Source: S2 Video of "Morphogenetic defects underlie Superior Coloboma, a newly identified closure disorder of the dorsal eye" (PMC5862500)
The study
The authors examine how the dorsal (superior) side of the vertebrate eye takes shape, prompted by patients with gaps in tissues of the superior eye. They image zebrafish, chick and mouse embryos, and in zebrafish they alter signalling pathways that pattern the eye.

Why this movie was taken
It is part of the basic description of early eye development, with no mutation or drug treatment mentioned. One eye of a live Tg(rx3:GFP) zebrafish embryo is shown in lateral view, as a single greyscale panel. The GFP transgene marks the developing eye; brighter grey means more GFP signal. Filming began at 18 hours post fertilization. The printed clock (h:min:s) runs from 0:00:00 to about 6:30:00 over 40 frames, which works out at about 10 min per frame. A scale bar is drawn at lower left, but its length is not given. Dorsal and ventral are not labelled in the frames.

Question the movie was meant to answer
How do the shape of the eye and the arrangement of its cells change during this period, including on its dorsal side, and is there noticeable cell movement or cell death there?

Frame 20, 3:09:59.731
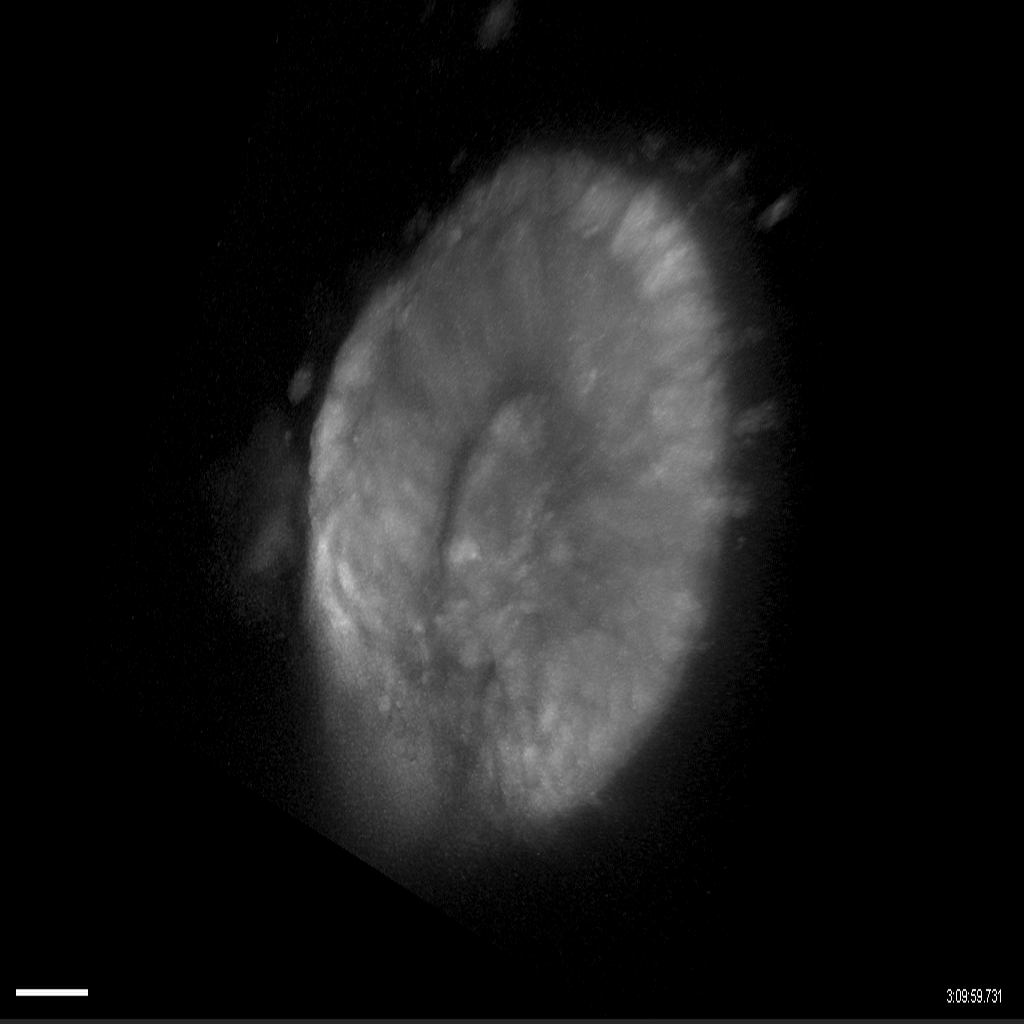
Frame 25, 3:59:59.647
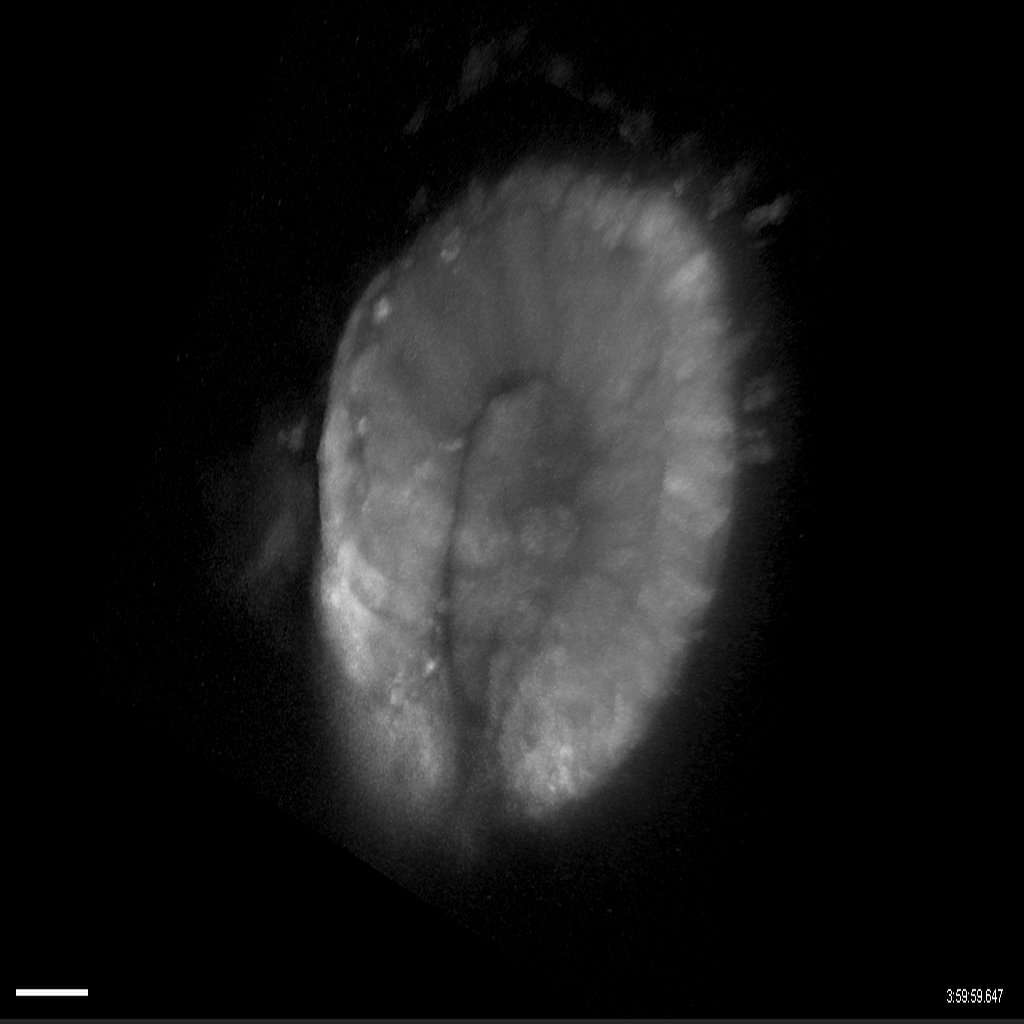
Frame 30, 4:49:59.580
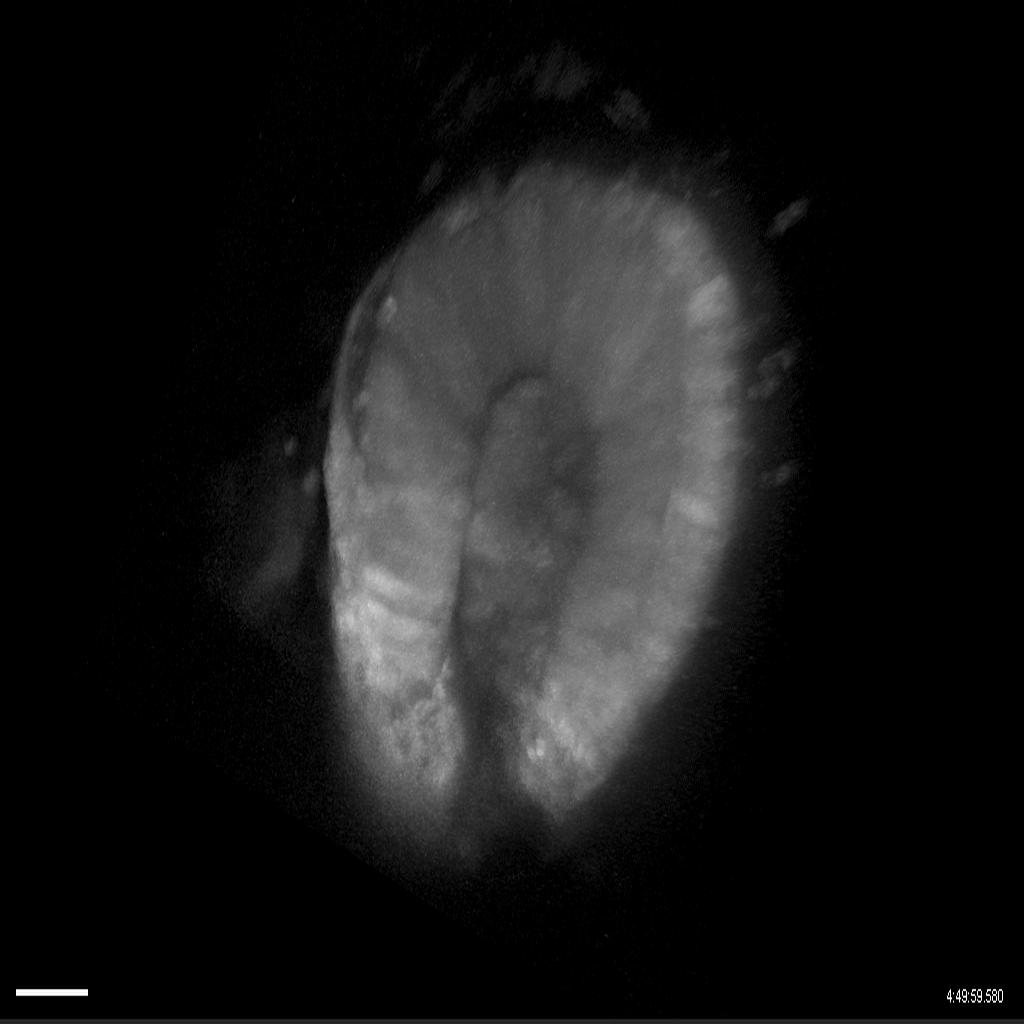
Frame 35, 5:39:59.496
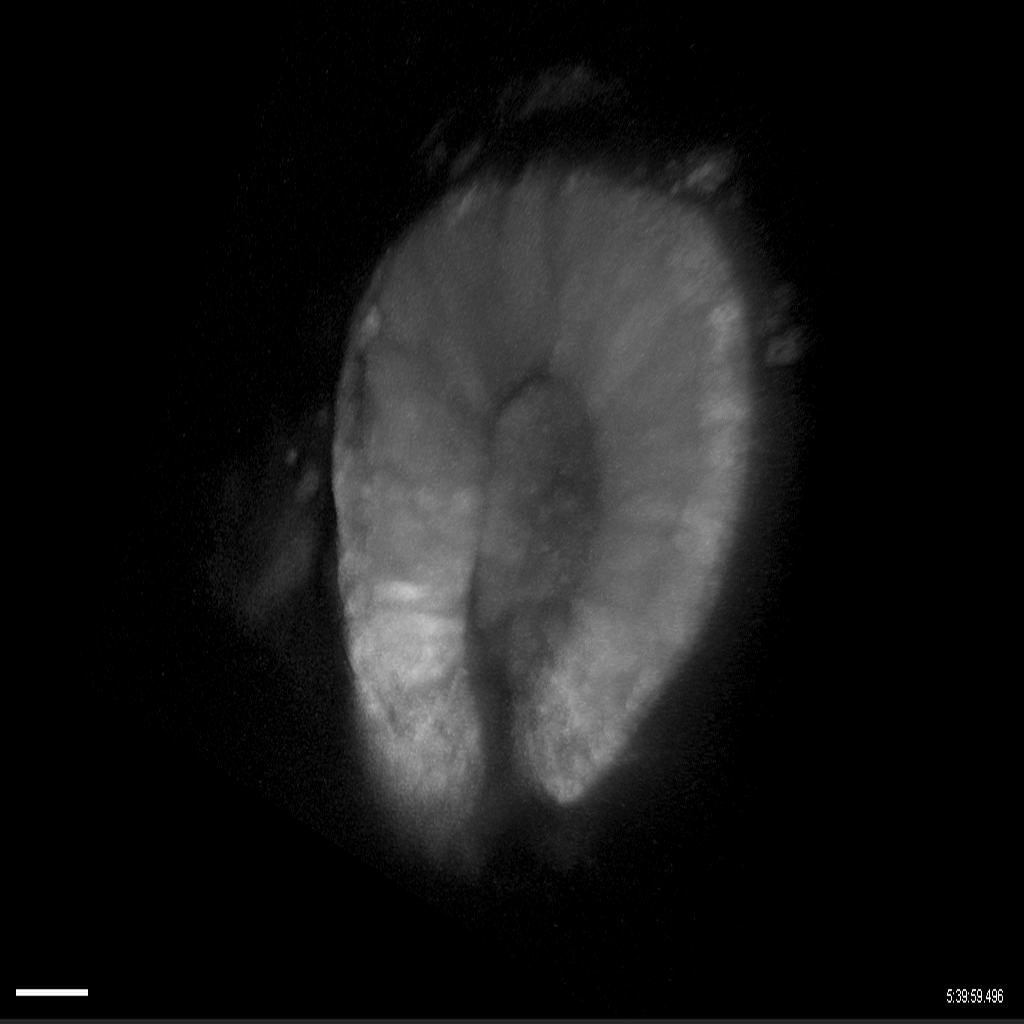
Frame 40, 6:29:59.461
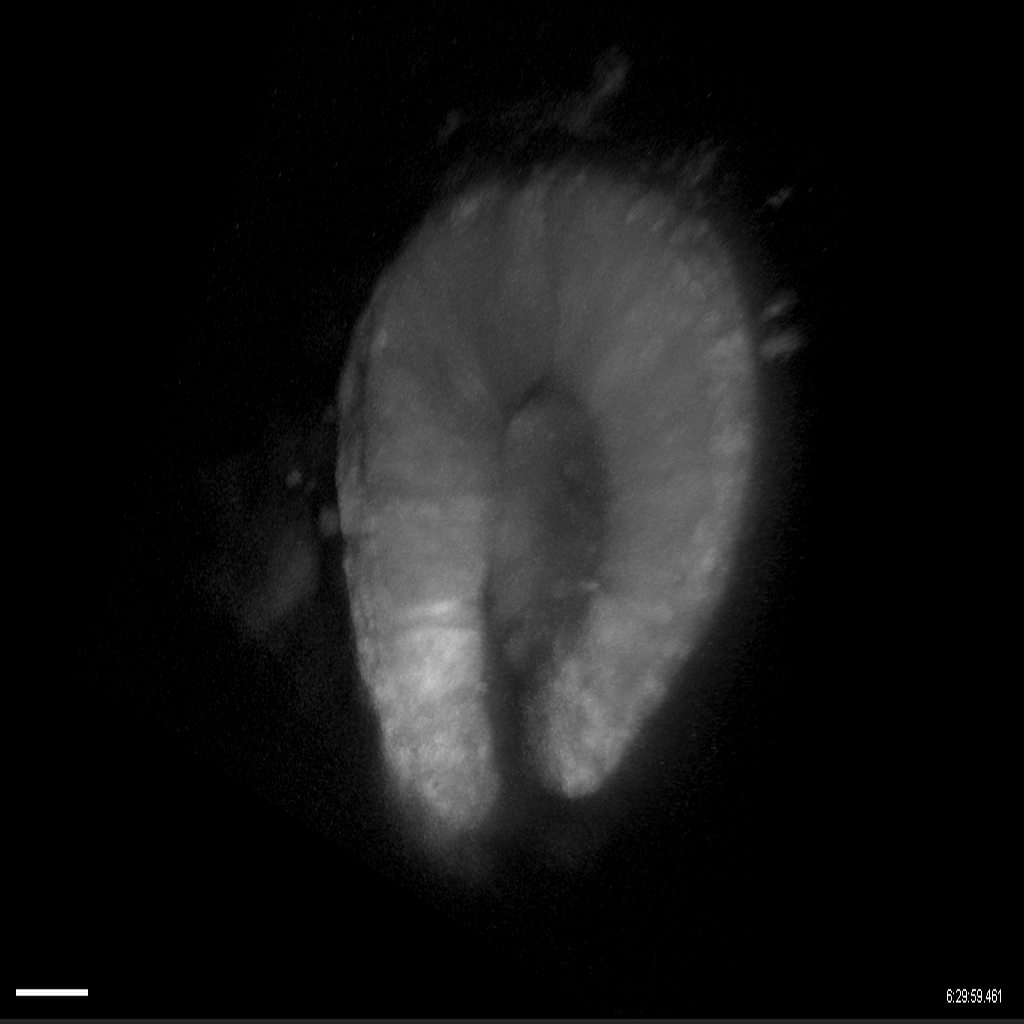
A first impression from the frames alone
A persistent dorsal radial line, in places paired around a brighter column, forms without an obvious cell stream. Dark radial lines persist at nearly the same place while the ventral lobes are remodelled. From about frames 31 to 37 one line becomes sharper, and a second, fainter line seems to bound a slim brighter column beside it. The cup edge below changes from an arch or corner to a small peak. Established: older eyes of this line have a superior ocular sulcus opposite the fissure. Inference: the sulcus may begin as a basal kink or a wedge of differently shaped cells, and not as a split between two moving sheets. Aligned cell borders or depth shading remain possible.

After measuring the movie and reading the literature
A dark crease in the upper fish eye
In one zebrafish eye, a thin dark line at the top stays in place for more than three hours; it is probably the already known groove of the upper eye, but a single flat movie cannot show that it is a groove or how it starts.

What cannot be tested comes first. This is one eye in one flattened movie. Without z-sections, membrane label or laminin, it cannot show that the line is an indentation, or how a groove begins.

What is seen: as the sheet becomes a cup and the fissure opens at the bottom, a thin dark radial line crosses the opposite wall and ends at the peak of the cup's inner edge. It lies at +5.5 to +8.5 degrees in 20 of 20 frames, 21-40, and its prominence rises from 0.064-0.091 to 0.101-0.123 at about frame 30. A fainter partner bounds a brighter column until frame 33. The line is older than reported, with a trough there by frames 15-19. It is also less special early on: 3rd among about seven stripes in frames 21-29, and 1st only in frames 32-40.

Nothing streams along the line, but its surroundings may not be still. Near the lens, 4 of 5 stripe features on the left and 4 of 4 on the right move toward it in frames 18-34; other centres keep the direction (18/22 and 19/19, not independent). Against this, the mid-wall result on the right depends on the chosen centre, the outer wall shows no lean, and upward drift could mimic part of it, though the eye's top moved down. These are stripes and not tracked cells.

The likeliest identity is an edge of the superior ocular sulcus, about 60%. The published groove appears at 19-20 hpf and widens at 22-24 hpf. S3 shows one sharp and one faint edge, and Fig 7D has a thin dorsal line opposite the fissure. Against it: the line is weakest when the sulcus should be most distinct, it dims the signal by only about 10%, and the authors mark the sulcus in similar projections at an outline notch, which here lies to the left. Ordinary cell borders and the oblique left line remain rivals. S1 Video is pixel-identical to this movie, so it is no replicate.

The first reader's mechanism is not supported. A laminin-lined gap exists by 22 hpf, so sharpening at 23-24 hpf is not how the groove begins. Published tracking shows nasal and temporal flow round a static dorsal pole, and a later paper credits that pole with the dorsal fissure. A still line between two moving sides fits this at least as well as a local kink.

The structure and timing are in the source paper. What is left is a suggestive inward lean in one eye, worth a test by cell tracking in sectioned stacks.

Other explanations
(1) Aligned borders of ordinary columnar cells with uneven GFP, about 20%. For: stripes near -47, -28, +23 and +47 deg are as strong until frame 29. Against: only this one becomes and stays strongest, over the cup-edge peak. (2) The sulcus is the oblique left line at about -40 to -47 deg, from the outline notch to the cup-edge corner, about 17%. For: the authors' asterisks in S4 Fig and Fig 4C sit at outline notches. Against: in S4 Fig that place is opposite a lower-right fissure, while here the fissure points down. The two lines might also be the two edges of a wide sulcus. (3) Depth, focus or display artefact, about 3%. Against: fixed in place in 20 of 20 frames while the eye shifts and fades smoothly. Separate mechanism question: a basal kink or wedge as the sole origin, under 10%, not testable in a projection.

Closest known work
Nearest: PMC5862500 (source, opened): same groove, reporter and stage, no fusion, no significant cell movement; it does not describe this line's gradual sharpening or any inward lean. PMC4337729 (opened): flow round nasal and temporal rims past static dorsal and ventral poles; the passages read do not describe a dorsal groove. PMC6395882 (passages read): says the static dorsal pole 'is causing the emerging dorsal fissure', citing the source; nearest published explanation, made as a remark. PMC5380436 (passages read): basal shrinkage and rim migration shape the cup; not specific to this groove. PMC5110244 (abstract only): basal constriction in the optic cup. What is left as new: only a suggestive lean of the inner ends of stripes toward a still line, in one eye.

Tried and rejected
Dense optical flow recovers a synthetic shift but scatters on radial stripes; not used. First combined script gave no output, rerun as a check. Tracks of central inner-arc stripes depend on the centre or jump; not used. The mid arc on the right is centre-dependent and counts against a general convergence claim. Outer-arc tracks at +34 deg and beyond run along the bright margin (shifts of 10-27 deg) and were not interpreted. S1 rejected as a replicate.

